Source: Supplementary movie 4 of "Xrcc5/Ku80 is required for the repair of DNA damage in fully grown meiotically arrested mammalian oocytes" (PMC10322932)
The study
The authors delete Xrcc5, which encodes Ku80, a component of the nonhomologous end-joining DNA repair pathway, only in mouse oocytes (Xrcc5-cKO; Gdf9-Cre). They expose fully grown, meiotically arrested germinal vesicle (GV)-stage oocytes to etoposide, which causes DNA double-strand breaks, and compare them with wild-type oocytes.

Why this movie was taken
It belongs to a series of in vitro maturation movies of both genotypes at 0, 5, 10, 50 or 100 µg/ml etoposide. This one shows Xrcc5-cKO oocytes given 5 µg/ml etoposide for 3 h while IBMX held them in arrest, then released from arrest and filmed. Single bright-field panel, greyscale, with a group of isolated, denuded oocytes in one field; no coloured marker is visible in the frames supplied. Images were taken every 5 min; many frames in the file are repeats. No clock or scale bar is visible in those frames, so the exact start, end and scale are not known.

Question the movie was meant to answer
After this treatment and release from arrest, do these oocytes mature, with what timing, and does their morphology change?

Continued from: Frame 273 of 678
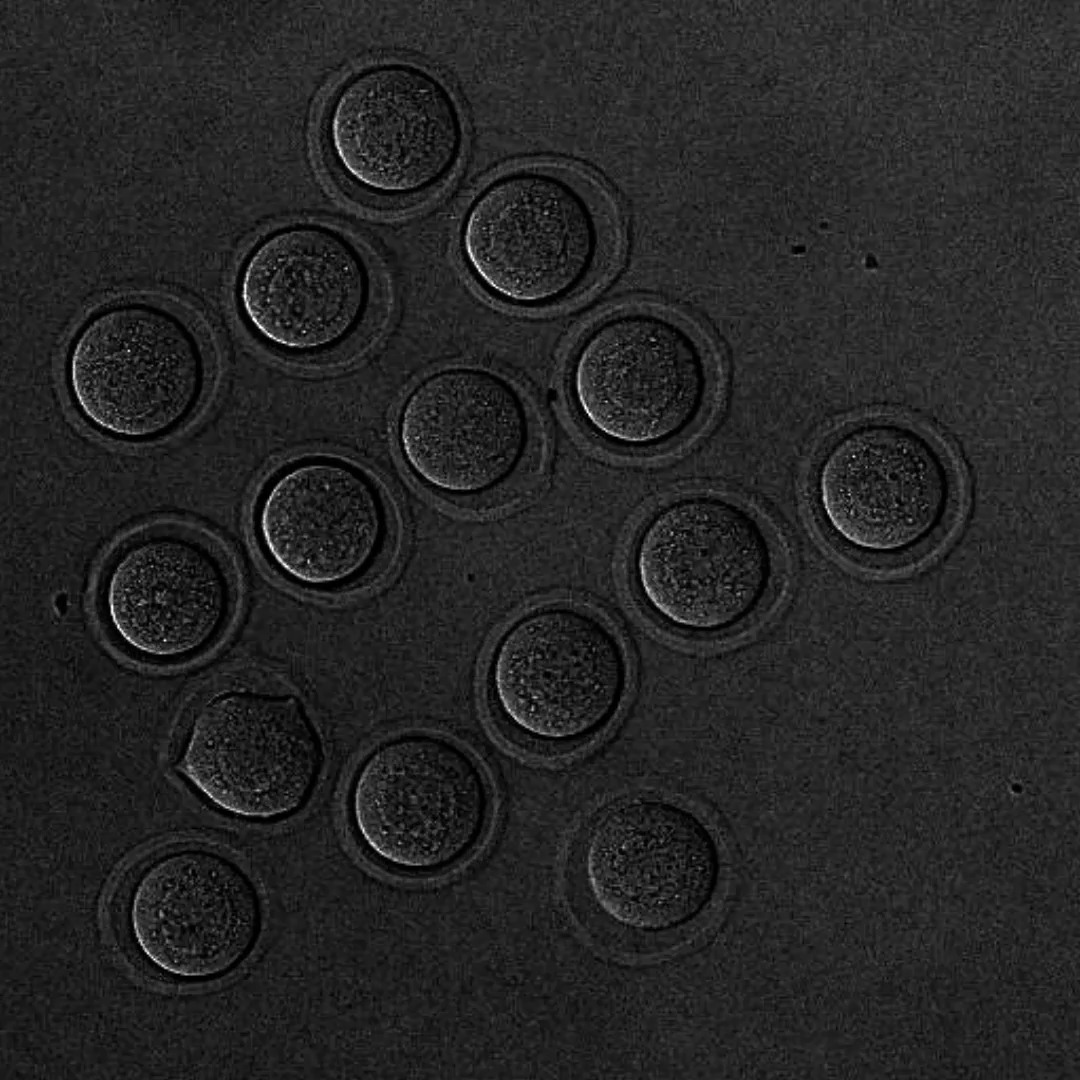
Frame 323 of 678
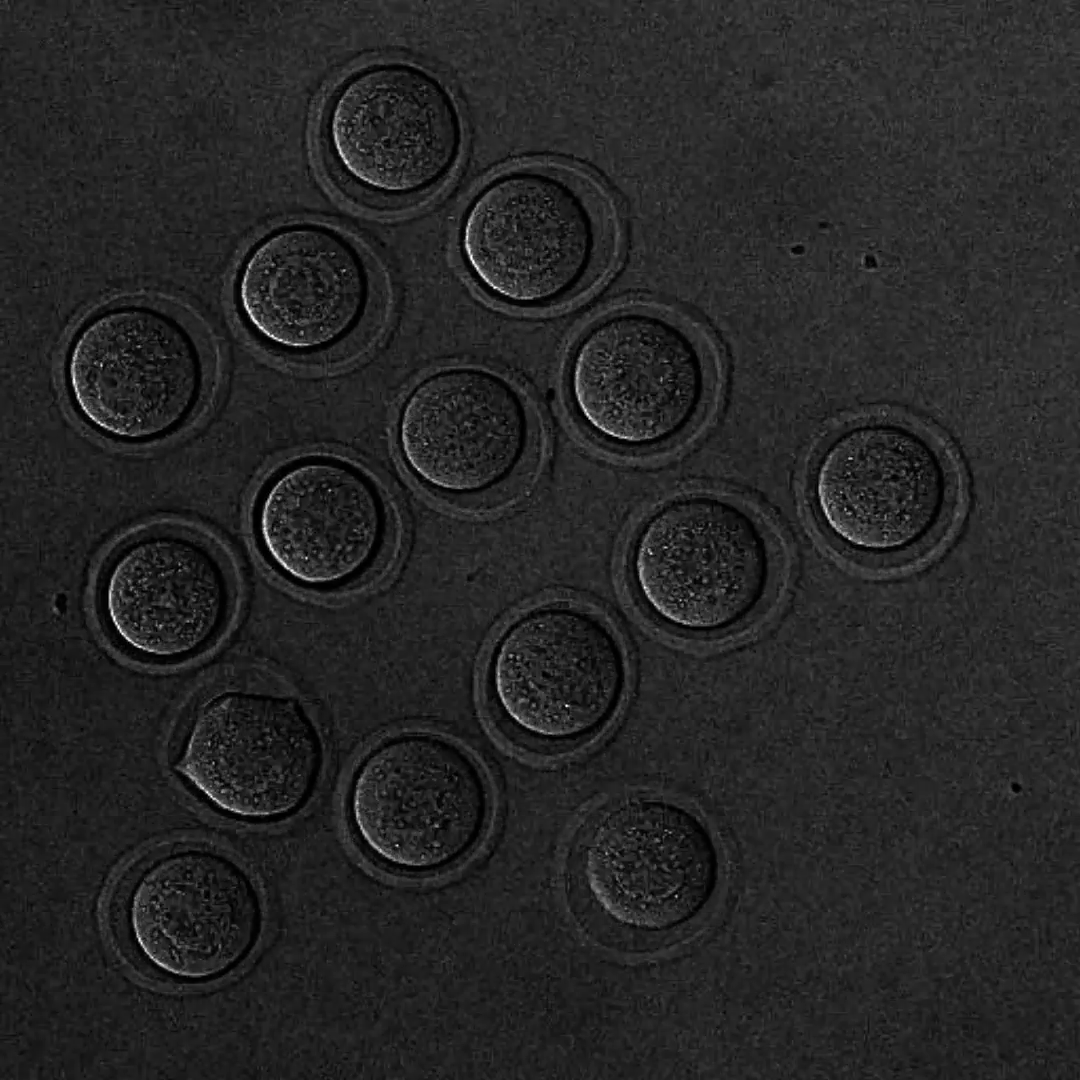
The resumed oocytes remain in meiosis I, and their organelles continue to sort without any division. The ring of granules around a smoother centre is now plainer in the central cell's upper-left neighbour and in the topmost cell's lower-right neighbour, while the lower-right cell shows a rounded central zone. In the central cell's upper-right neighbour, the ring gives way to coarser, scattered clumps, so these patterns are changing rather than fixed. Microtubules and actin around a forming spindle probably drive this, though focus affects the texture and no spindle is resolved.

The holdout above the flattened oocyte keeps a central spot through most of the interval, then shows only a vague patch at the end. It has faded and recovered before, so breakdown remains unproven.

The flattened oocyte keeps its corners without clear progress. No cell shows cortical bulging or a polar body over about 60 minutes. At just over 6 hours this is still the expected state: untreated oocytes of either genotype, filmed the same way, show no polar body at this point either. A block at anaphase cannot be read yet.

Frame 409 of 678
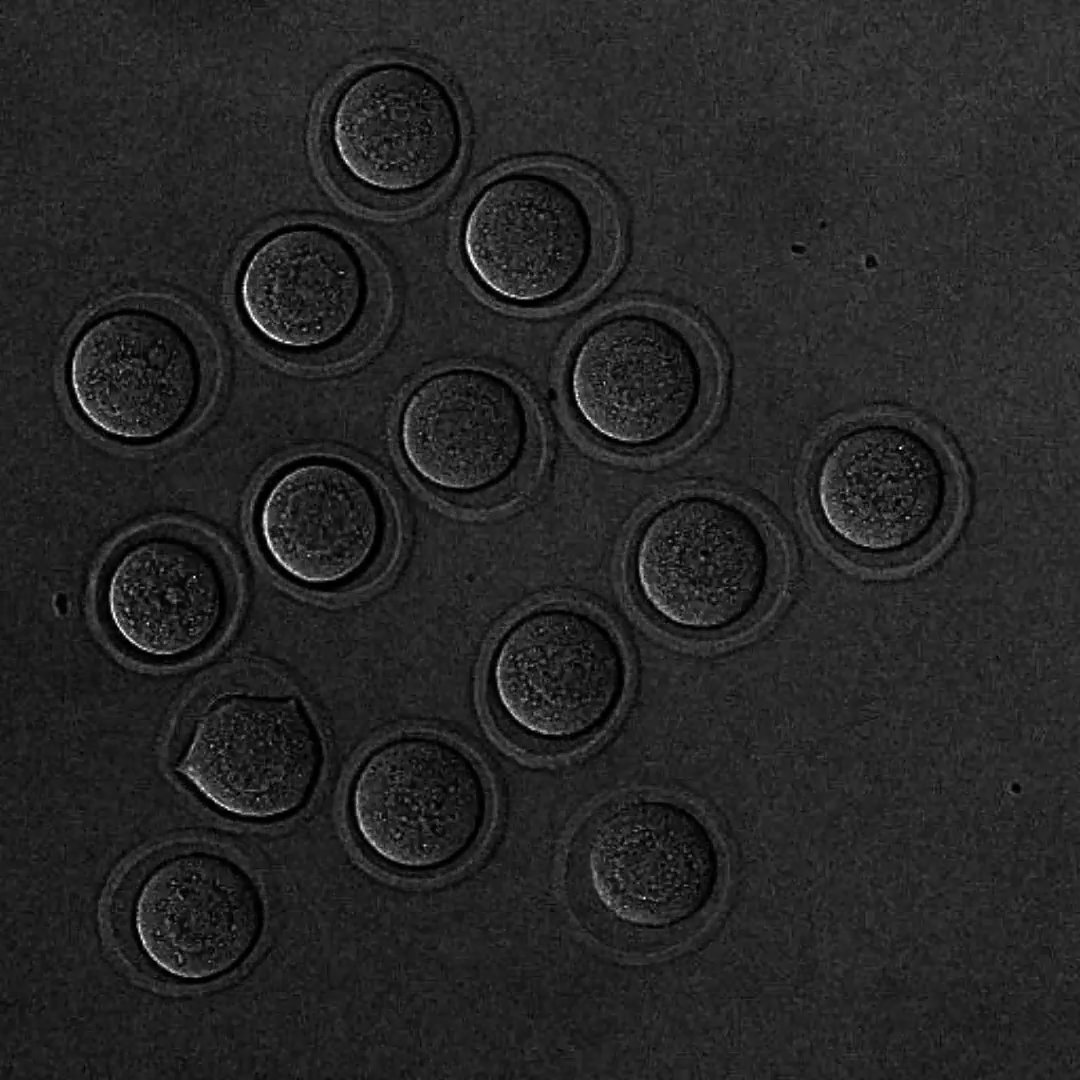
The group still sits at two points: one oocyte in prophase I and the others in meiosis I without dividing. The holdout just above the flattened oocyte shows a round nucleolus again, which stays recognisable with varying sharpness to the end of the interval. Its loss in the last note was therefore a focus change, and this nucleus is still intact.

Among the resumed oocytes, the central cell's upper-left neighbour keeps its granular ring, the upper-right neighbour regains one after its clumped phase, and the lower-left neighbour forms one. Their organelles probably remain loosely organised around a central spindle or chromosome mass that is not resolved. A central ring does not by itself show failed migration, because untreated oocytes also keep one until about an hour or two before they divide.

The flattened oocyte keeps both corners without further deformation. The others are slowly losing volume: at about 8 hours their diameter averages some 3% below its early peak. No cell bulges or extrudes a polar body over these 100 minutes, but untreated companion oocytes have not done so by this time either, so a block before anaphase I is possible rather than shown.

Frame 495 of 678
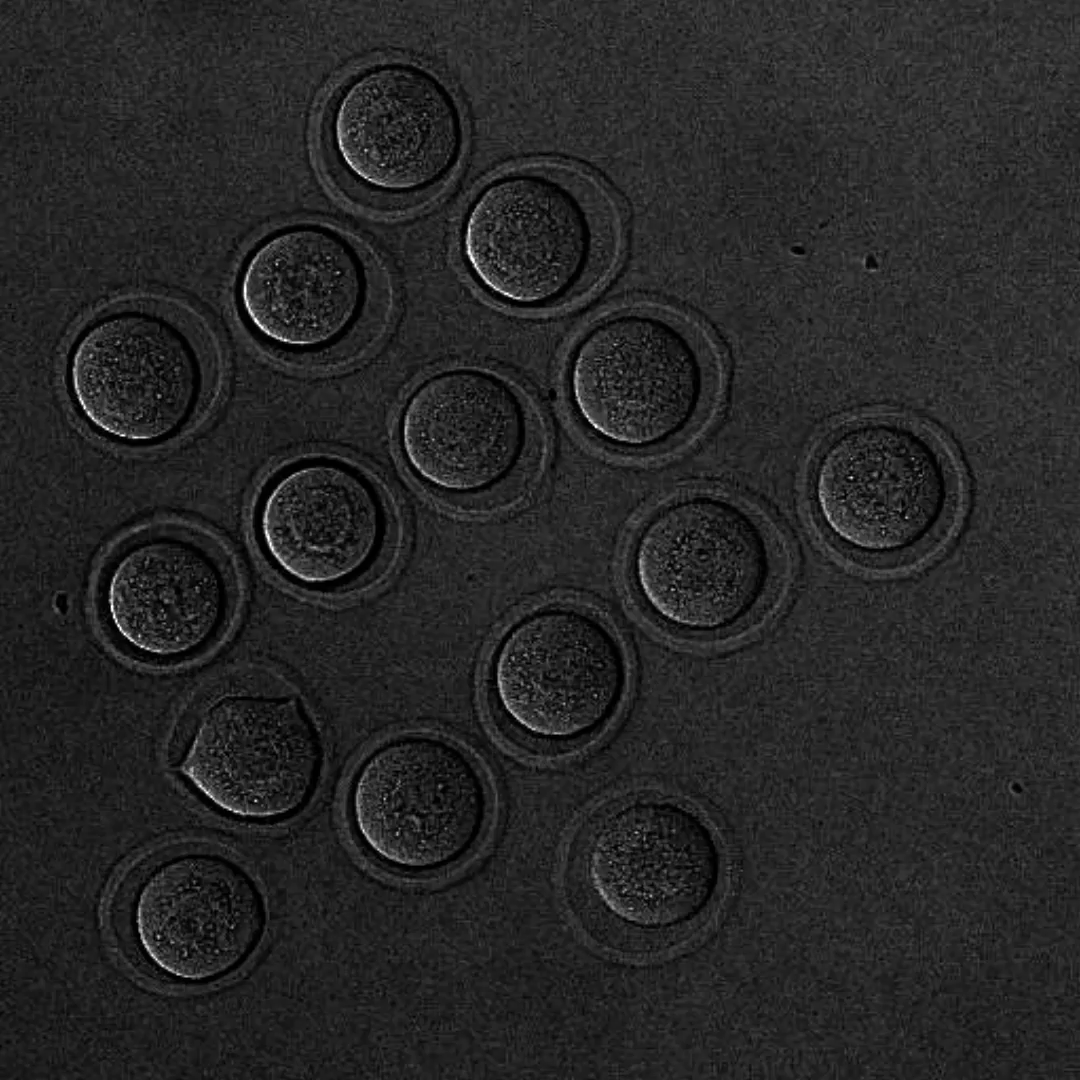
The oocytes stay at the same two stopping points, and the resumed cells keep reshuffling their cytoplasm without dividing. In the central cell's lower-left neighbour, the wide granular ring opens into an arc and then closes again as a smaller, denser ring near the centre. The upper-left neighbour's ring becomes patchier, and a central cluster becomes plainer in the cell beside the flattened oocyte. Such reversible sorting suggests an active cytoskeleton, probably acting around a spindle or chromosome mass that is not resolved, though focus contributes. No granule cluster moves steadily to the cortex, and no cell bulges or forms a polar body. At nearly 10 hours the group reaches the time when the very first untreated companion oocytes extrude theirs, so a block before anaphase I can only now begin to be tested.

The holdout's nucleolus dims to a vague patch by the end. It has recovered from this before, so breakdown remains unproven.

The flattened oocyte keeps both corners; its lower one may be slightly more drawn out, but the cell neither rounds up nor fragments. The others remain smooth and intact, giving no visible sign of death over these 100 minutes.

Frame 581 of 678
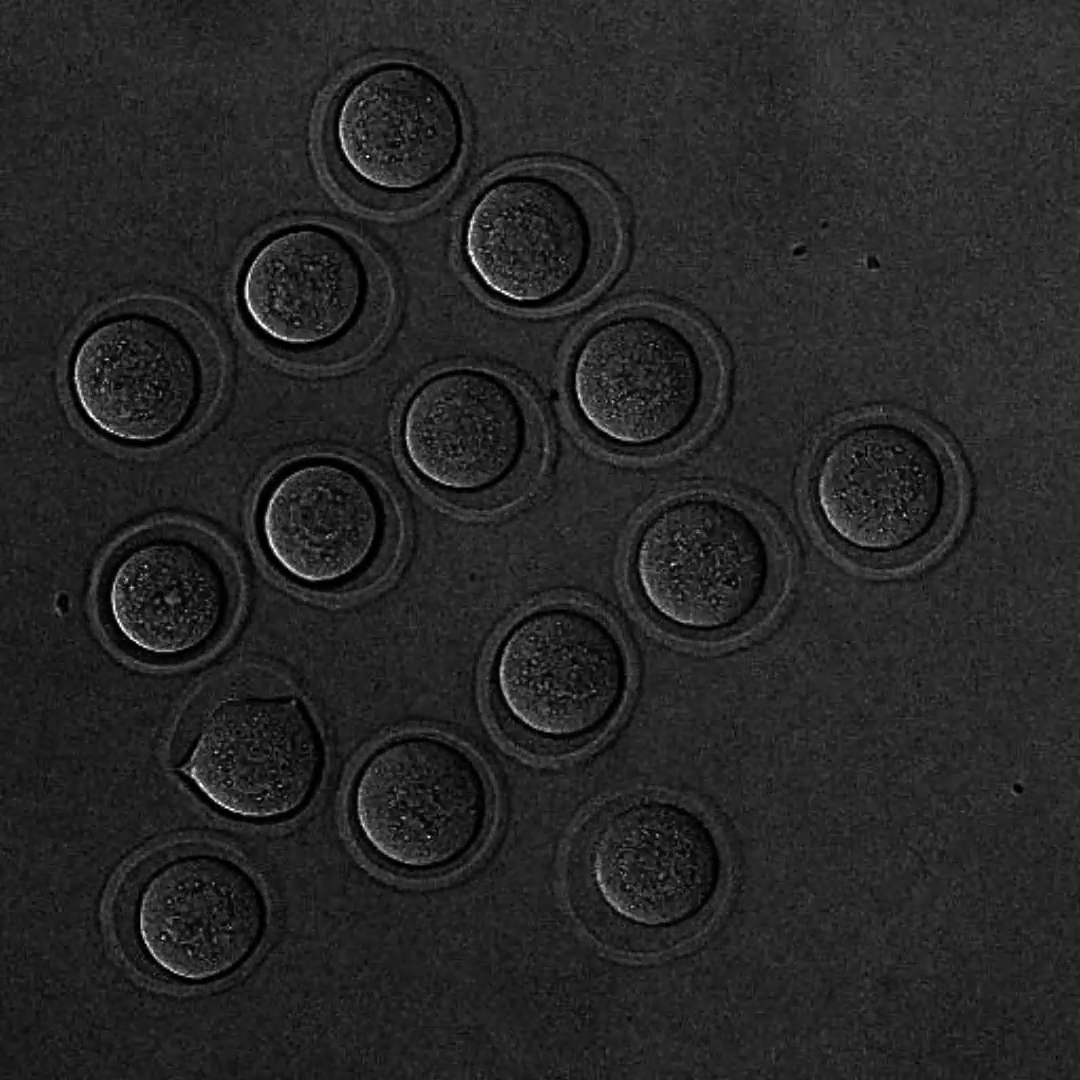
The oocytes remain at their two stopping points, and the one holdout proves not to have resumed. The cell just above the flattened oocyte again shows a small, round central spot that persists to the end, so its earlier dimming was probably a focus change and it still has an intact germinal vesicle.

The resumed cells keep moving their organelles without dividing. In the central cell's lower-left neighbour, the small ring loosens, clears around a smoother centre and is still ringed at the end. Its upper-left neighbour stays coarsely clumped. This turnover suggests that cytoskeletal transport continues, although focus contributes and no spindle is resolved. No pattern moves persistently toward the cortex.

No cell bulges or forms a polar body over these 100 minutes, to about 11 hours. This is now informative: about half of the untreated companion oocytes have extruded theirs by this time, so a block or marked delay before anaphase I becomes the better reading. The flattened oocyte keeps both corners without clear progress. The round cells go on shrinking smoothly, to about 4–5% below their peak diameter, but none fragments, so arrest has not led to overt death.

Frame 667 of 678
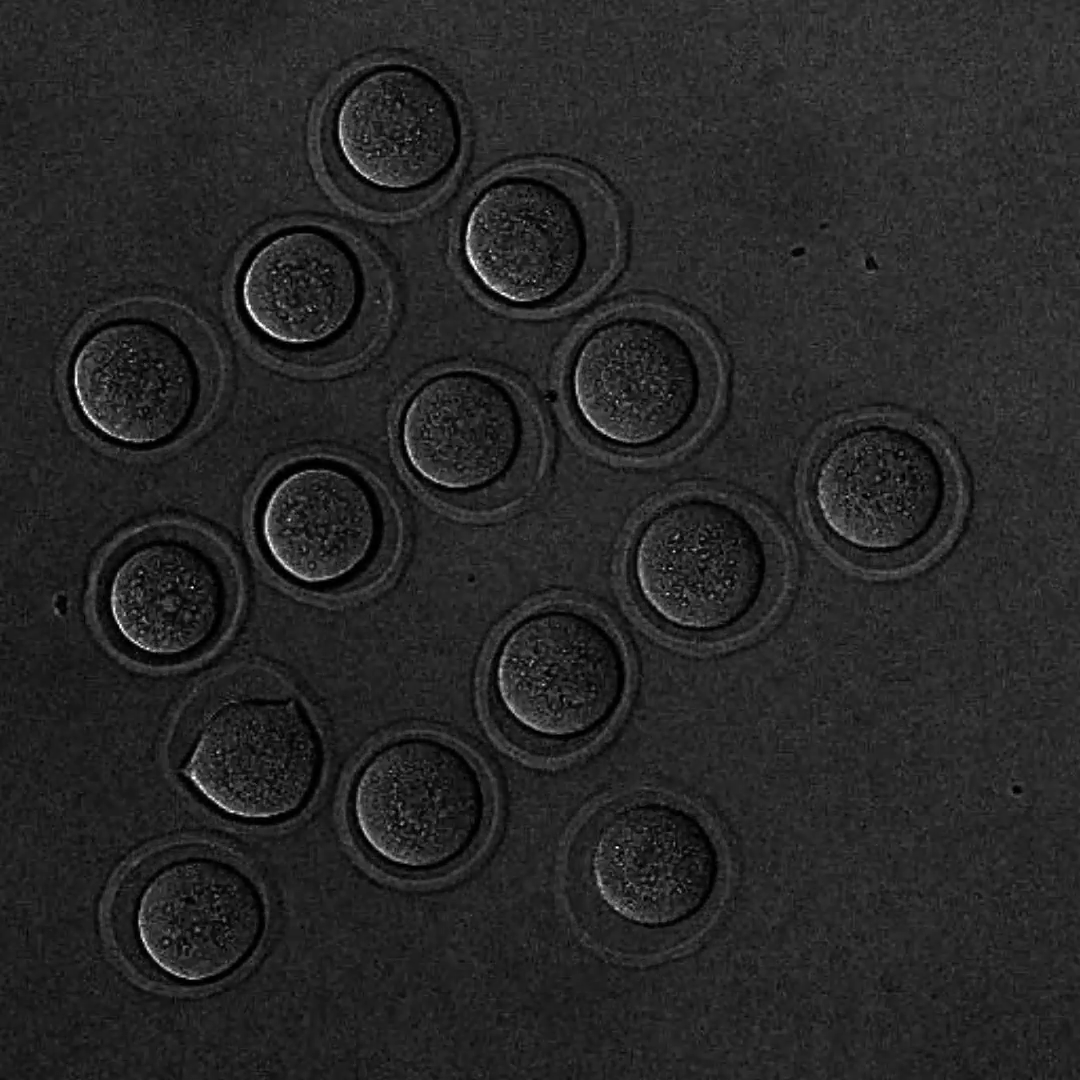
The oocytes approach the end of the movie, about 13 hours, without completing meiosis I: fourteen of fifteen have probably broken down the germinal vesicle, yet none shows a polar body. One could hide above or below a cell, but hardly in all fourteen, and in the untreated companion movies most oocytes have extruded one by now.

Their granules still rearrange without moving persistently to the cortex. In the central cell's lower-left neighbour they regather into a patch, then spread more evenly; in its upper-right neighbour a faint ring comes and goes. Cytoskeletal transport probably persists, although focus contributes.

The holdout keeps its central spot until near the end, when it becomes indistinct; given its earlier recoveries, I would not call breakdown. The flattened oocyte keeps both corners, and no cell collapses or fragments.

The outcome fits permissive entry followed by a block before anaphase I. In other mouse oocytes, etoposide damage keeps the spindle checkpoint active and APC/C inhibited (PMC4659839), without measurable loss of spindle attachment or tension (PMC5665484). That is probably happening here, though no checkpoint protein is imaged. Wild-type oocytes at this dose also show no polar body, so the block does not need Ku80 loss.

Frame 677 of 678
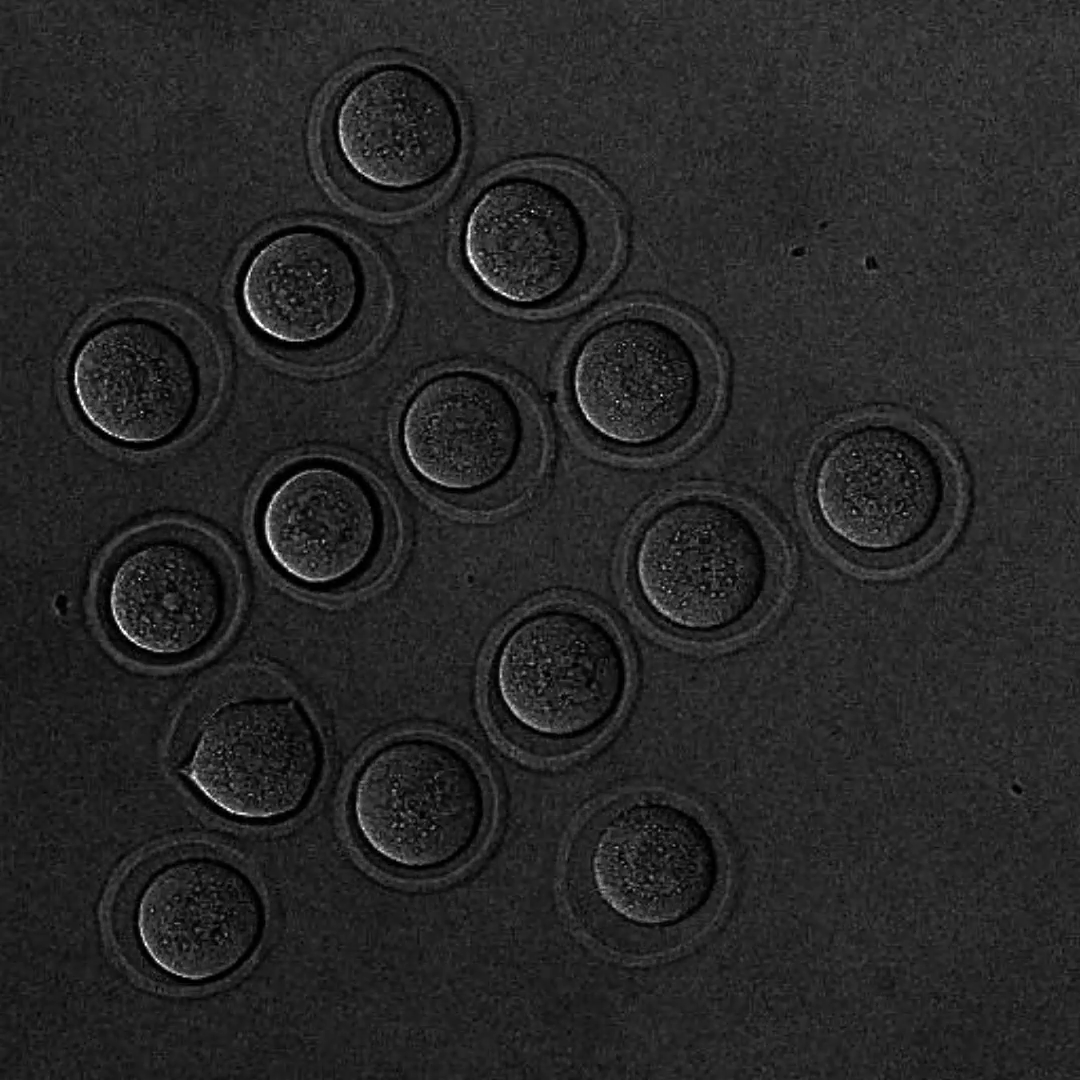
The movie ends with the oocytes at the same two stopping points. The holdout just above the flattened oocyte shows its small, round central spot again, so the indistinct image in the last note was probably another focus change. Its germinal vesicle is most likely still intact and CDK1 has not passed its threshold.

The other fourteen keep no distinct nucleolus, and none bulges or shows a polar body. Their granules only shuffle locally, with no steady movement toward the cortex, over about 10 minutes. The flattened oocyte keeps both corners, and no cell visibly collapses or fragments.

Breaks left by etoposide, if present without Ku80, therefore did not stop most cells entering meiosis I, but none visibly completed it in about 13 hours, some 12 hours after most germinal vesicles broke down. A block before anaphase I remains the likeliest reading, perhaps through sustained APC/C inhibition. Later extrusion is not excluded, because filming stops soon after the normal time. The untreated and wild-type companion movies point to etoposide rather than Ku80 loss as the cause at this dose, though each is a single field.

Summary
Mouse oocytes wait in prophase I until falling cAMP lets CDK1–cyclin B dismantle the germinal vesicle. A spindle then forms, and APC/C activation triggers anaphase I and polar body extrusion. Only nucleolus loss and polar bodies can be scored here. The file holds 159 distinct images, each repeated about four times; at 5 min per image it covers about 13 h. Times run from the first frame, and a pause at the brightness step after frame 61 cannot be excluded.

All or nearly all of the fifteen Ku80-deficient oocytes began with an intact nucleus. The first lost its nucleolus by frame 33 (40 min), several by frame 49 (1 h), and twelve by frame 63 (75 min). Two more followed at frame 83 (1.7 h) and, in the eccentric-nucleus central oocyte, frame 147 (about 3 h). Most losses took only one or two images while the group was asynchronous, fitting a switch-like CDK1 rise with cell-specific timing. One oocyte kept its nucleolus to the end.

The other fourteen shuffled their granules without visible division through frame 677 (13.2 h). One already flattened oocyte became two-cornered by frame 255 (5 h).

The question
Most oocytes resume meiosis after 5 µg/ml etoposide: fourteen of fifteen probably lose the germinal vesicle, mostly 40–75 min into the movie (compare frames 1, 57 and 169). None visibly matures to polar body extrusion by frame 677. In the untreated companion movies, polar bodies appear from about 9.5–10 h and reach 9 of 12 wild-type and 7 of 10 Xrcc5-cKO oocytes by the same frame. A block before anaphase I is therefore likely, with very late extrusion not excluded.

Wild-type oocytes given the same dose behave alike: 14 of 15 lose the nucleolus, about half of them after 60 min, and none shows a polar body. The block thus goes with etoposide and does not need Ku80 loss. Whether Ku80 loss worsens it cannot be seen at a dose where both genotypes stop. Each comparison is one field, and the delay from release to first frame may differ. Morphology stays largely normal: one oocyte, flattened from the start, deforms further, and none fragments. Similar corners form in untreated oocytes.

In other work, etoposide left breakdown timing normal in mouse oocytes but blocked meiosis I through the spindle checkpoint (PMC4659839), without loss of spindle attachment or tension (PMC5665484). This movie fits that but does not image it.

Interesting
The oocytes swell by about 1–2% in diameter in the first 100 min or so, then most shrink steadily to about 6% below that peak, roughly 15% of their volume (frames 1, 83 and 677). The prophase-arrested holdout shrinks like the rest, so this is not a consequence of meiotic progress. Untreated wild-type oocytes shrink too, whereas wild-type oocytes at this dose do not, so culture osmolarity is a likelier cause than damage. Confident of the change, not of its cause; measure osmolarity across wells.

The flattened oocyte's corners sharpen as its upper edge withdraws from the zona. Persistent adhesion there could pull them out as the cell shrinks. Untreated oocytes form similar corners but round up before or around extrusion, so what may differ here is the missing recovery. Shape change is certain, adhesion a guess; image actin and the zona, or remove the zona and see whether it rounds up.

Granules form central rings or patches that disperse and re-form without moving to the cortex (frames 135, 409 and 495). Untreated oocytes show such rings before dividing, and mitochondria encircle the meiosis I spindle (PMC6959240), so the rings suggest that meiosis I organisation persists rather than that migration failed. Moderate confidence, because focus contributes; image tubulin, chromosomes and mitochondria together, and add an MPS1 inhibitor, which released etoposide-arrested oocytes elsewhere (PMC4659839).

